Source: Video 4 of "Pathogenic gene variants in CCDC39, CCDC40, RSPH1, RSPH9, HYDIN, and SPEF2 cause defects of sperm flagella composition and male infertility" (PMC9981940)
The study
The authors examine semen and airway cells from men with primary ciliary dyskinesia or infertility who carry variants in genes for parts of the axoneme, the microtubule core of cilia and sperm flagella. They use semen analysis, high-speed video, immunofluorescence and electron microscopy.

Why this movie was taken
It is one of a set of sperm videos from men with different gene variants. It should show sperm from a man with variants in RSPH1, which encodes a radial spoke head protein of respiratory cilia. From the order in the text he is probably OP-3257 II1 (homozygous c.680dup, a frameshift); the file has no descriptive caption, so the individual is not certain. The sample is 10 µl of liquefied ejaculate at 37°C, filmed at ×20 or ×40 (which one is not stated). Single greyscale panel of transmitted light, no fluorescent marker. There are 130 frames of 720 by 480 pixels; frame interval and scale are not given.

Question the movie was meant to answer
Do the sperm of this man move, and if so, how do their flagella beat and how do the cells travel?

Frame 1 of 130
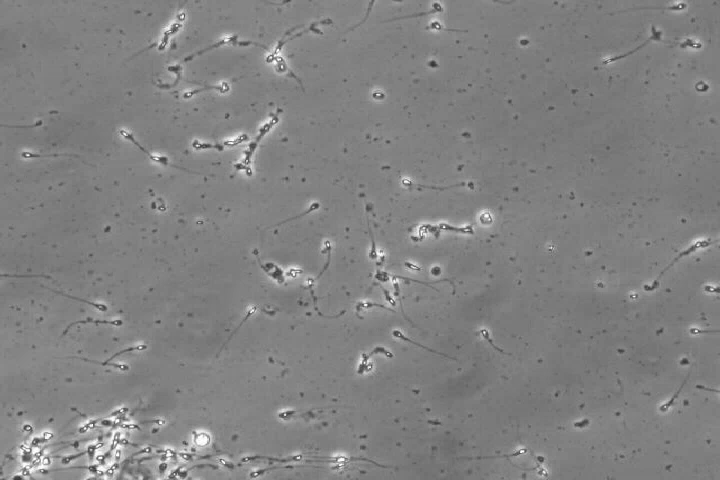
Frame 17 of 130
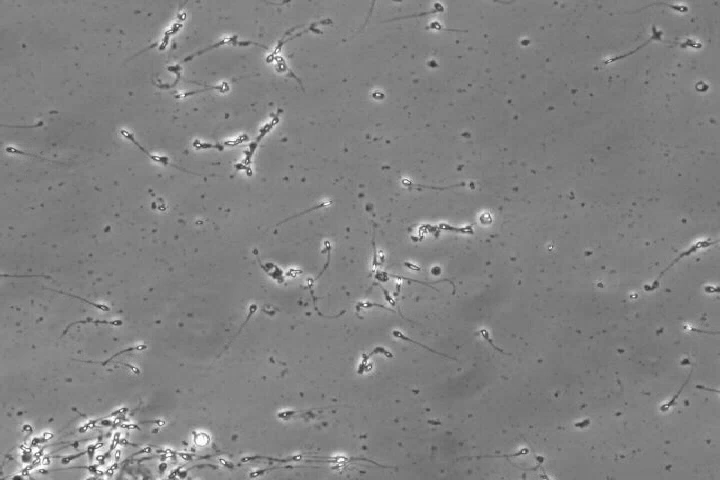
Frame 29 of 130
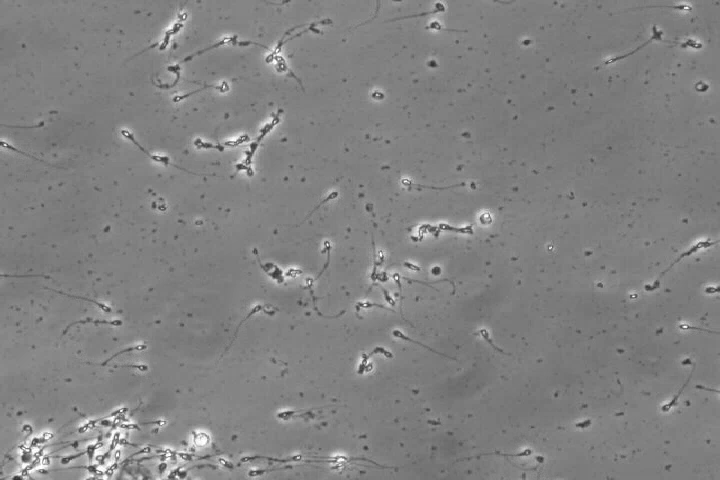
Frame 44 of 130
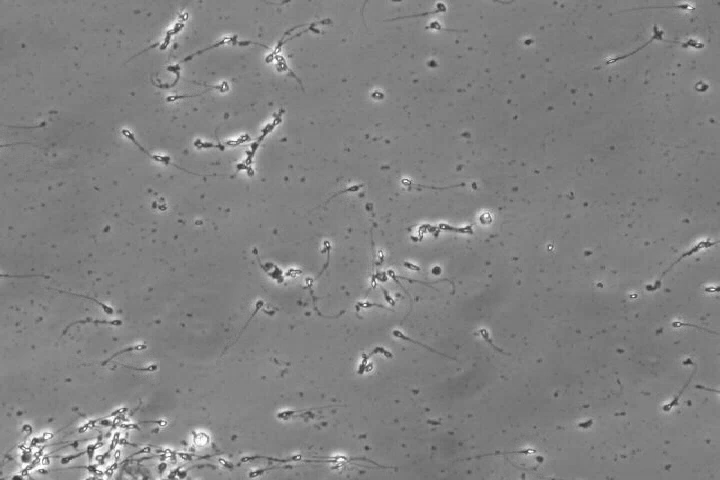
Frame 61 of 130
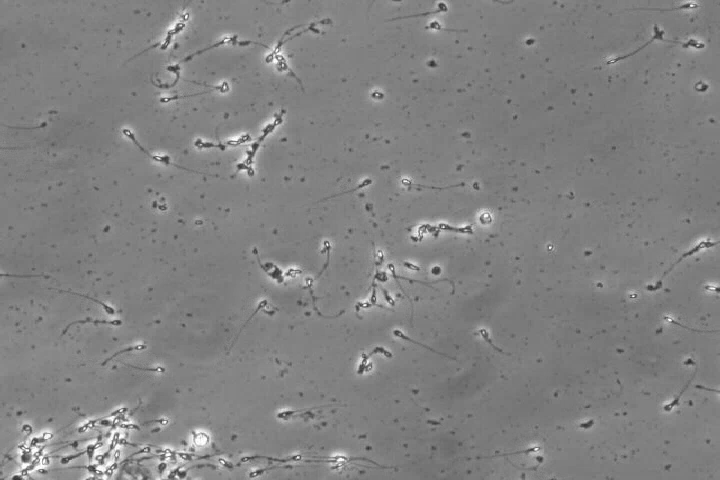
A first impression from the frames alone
Some sperm keep swimming headfirst although the man is said to carry RSPH1 variants. Seen: several cells advance headfirst on different headings to the last frame, some against the weak particle drift, and motile tails bow and straighten. Known: RSPH1 belongs to the radial spoke head in respiratory cilia, and mouse Rsph1 is reported to be essential for the sperm flagellum (PMC4049301, cited in the notes). Inference: if this man lacks the protein, the human sperm spoke head may work without it, perhaps through a paralogue. Residual protein, or the wrong individual being assigned to this file, are alternatives. One movie without controls cannot say whether the slowness comes from the genotype.

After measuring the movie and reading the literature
Some RSPH1-mutant sperm still swim forward slowly
At least five sperm in a video labelled as RSPH1-mutant really do swim forward, but the paper itself reports slow-progressive sperm in both men with this defect and shows that the RSPH1 protein is missing or severely reduced in their tails.

What could not be tested comes first: the filmed cells were not stained, the antibody epitope was not found, no frame rate is given and no matched control exists. The movie can show that some sperm swim, not why.

Radial spokes carry signals from the central microtubule pair to the dynein motors that bend a sperm tail. RSPH1 sits in the spoke head. The first reader saw sperm swimming in a movie assigned to a man with RSPH1 variants and proposed that the human sperm spoke head may work without it.

The swimming is real. Of 10 hand-picked heads, 5 moved 48-107 pixels along mostly straight paths (linearity 0.83-0.97): two left, one down, one right and one up-right. Floating debris drifted only about 10 pixels right and attached debris about 1 pixel. One closely viewed cell bends and straightens its tail while its head flips between bright and dark, consistent with rolling. Most spots stay in place: 4% of 112, debris included, exceeded 0.3 pixels per frame. In the other RSPH1 movie, 3 of 7 picked cells travelled 92-129 pixels. Movies of CCDC40 and HYDIN mutants show no head travel by eye, but the first is only 17 frames and neither was tracked. A frame-difference measure ranked the CCDC40 movie above this one and was discarded. The probable control is far faster per frame, under unknown settings.

The paper already says this. It describes immotile, non-progressive and slow-progressive sperm in both RSPH1 men, citing this video, and its table gives reduced but nonzero progressive motility. RSPH1 is present along control sperm tails and absent or severely reduced in both men, while most tail sections of one man keep a normal 9+2 core. Which of the two men is filmed matters little, since videos S4 and S5 are jointly assigned to them.

Why some cells still progress is open. One inferred route is that one spoke type does not need RSPH1: a later study notes that in patients' airway cilia RSPH1 loss removes the heads of spokes 1 and 2 but spares spoke 3. A man with RSPH4A variants, whose sperm also lack detectable RSPH1, kept 14.9% progressive motility. I found no support for a paralogue of RSPH1; the known proposal concerns RSPH6A for RSPH4A. A truncated protein remains possible, because the frameshift is late.

Verdict: observation confirmed and already reported by the authors. Swimming with little or no detectable RSPH1 is supported to the limit of their staining; a spoke head that works normally without it is not.

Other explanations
1. Passive drift. Against: debris moves about 10 px right while 5 cells move 48-107 px in several directions, 2 of them leftwards. Under 2%.
2. Residual or truncated RSPH1. For: p.Pro228Alafs*15 lies late in a 309-residue protein whose MORN repeats are mainly N-terminal, and the Figure 4 legend says "a severe reduction of the RSPH1 signal or no signal". Against: near-black staining, and similar swimming in the presumed movie of the splice-variant man. I could not find the antibody's epitope. About 25%.
3. A sperm paralogue replaces RSPH1. No evidence found; the proposal I found is RSPH6A for RSPH4A, not RSPH1. About 10%.
4. File belongs to another man. S4 and S5 are jointly assigned to the two RSPH1 men, so a swap between them leaves the gene unchanged. About 5% that the gene is wrong.
5. Slowness comes from clumping, debris or sample age rather than genotype. Not excluded; Video5 is cleaner and has similar px/frame, which argues only mildly against.

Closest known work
Nearest: PMC9981940 (source, opened): same movie and same statement of slow-progressive sperm with RSPH1 protein loss. Left as new here: only the tracked paths and the drift check; no new biology.
PMC9257073 (opened at passages): a man with RSPH4A variants whose sperm lack RSPH4A and RSPH1 signal yet have 49.1% motility and 14.9% progressive motility. Same: progressive sperm without detectable RSPH1; differs: primary gene is RSPH4A.
PMC10721216 (opened at passages): LRRC23 is an RS3 head component in sperm, and it cites airway work in which RSPH1 or RSPH4 loss removes RS1 and RS2 heads but not RS3; differs: not RSPH1-mutant sperm. The cited primary papers (Lin 2014; Yin 2019 mouse) were not opened.
PMC4049301 (opened at passages): RSPH1 loss in airway cilia; cites mouse RSPH1/meichroacidin as essential for sperm flagellum formation.
PMC8467018 and PMC7256033 (opened at passages): reviews; male infertility reported with RSPH1 (n = 1 in the second), RSPH6A proposed to compensate for RSPH4A.

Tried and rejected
Global registration and particle matching to explain travel as drift: rejected. Automated linker: includes debris, links only 42 of 87 spots in Video1, and crashed on Video2's short file, so Videos 2, 7 and 6 have no tracked speeds. Frame-difference area across movies went against the expected order: it rates Video2 (immotile in the paper) at 0.0161, above Video4 at 0.0067; no head-travel streaks are visible there, so I discarded it as a motility measure. Beat frequency: wobble periods differ between cells and spectral peaks are weak (10-31% of power), so none is claimed. The left-edge track gives a linearity above 1 (1.05), a smoothing artefact of a short track, and is not counted among the five; the second clump track shows large late swings and is not used.

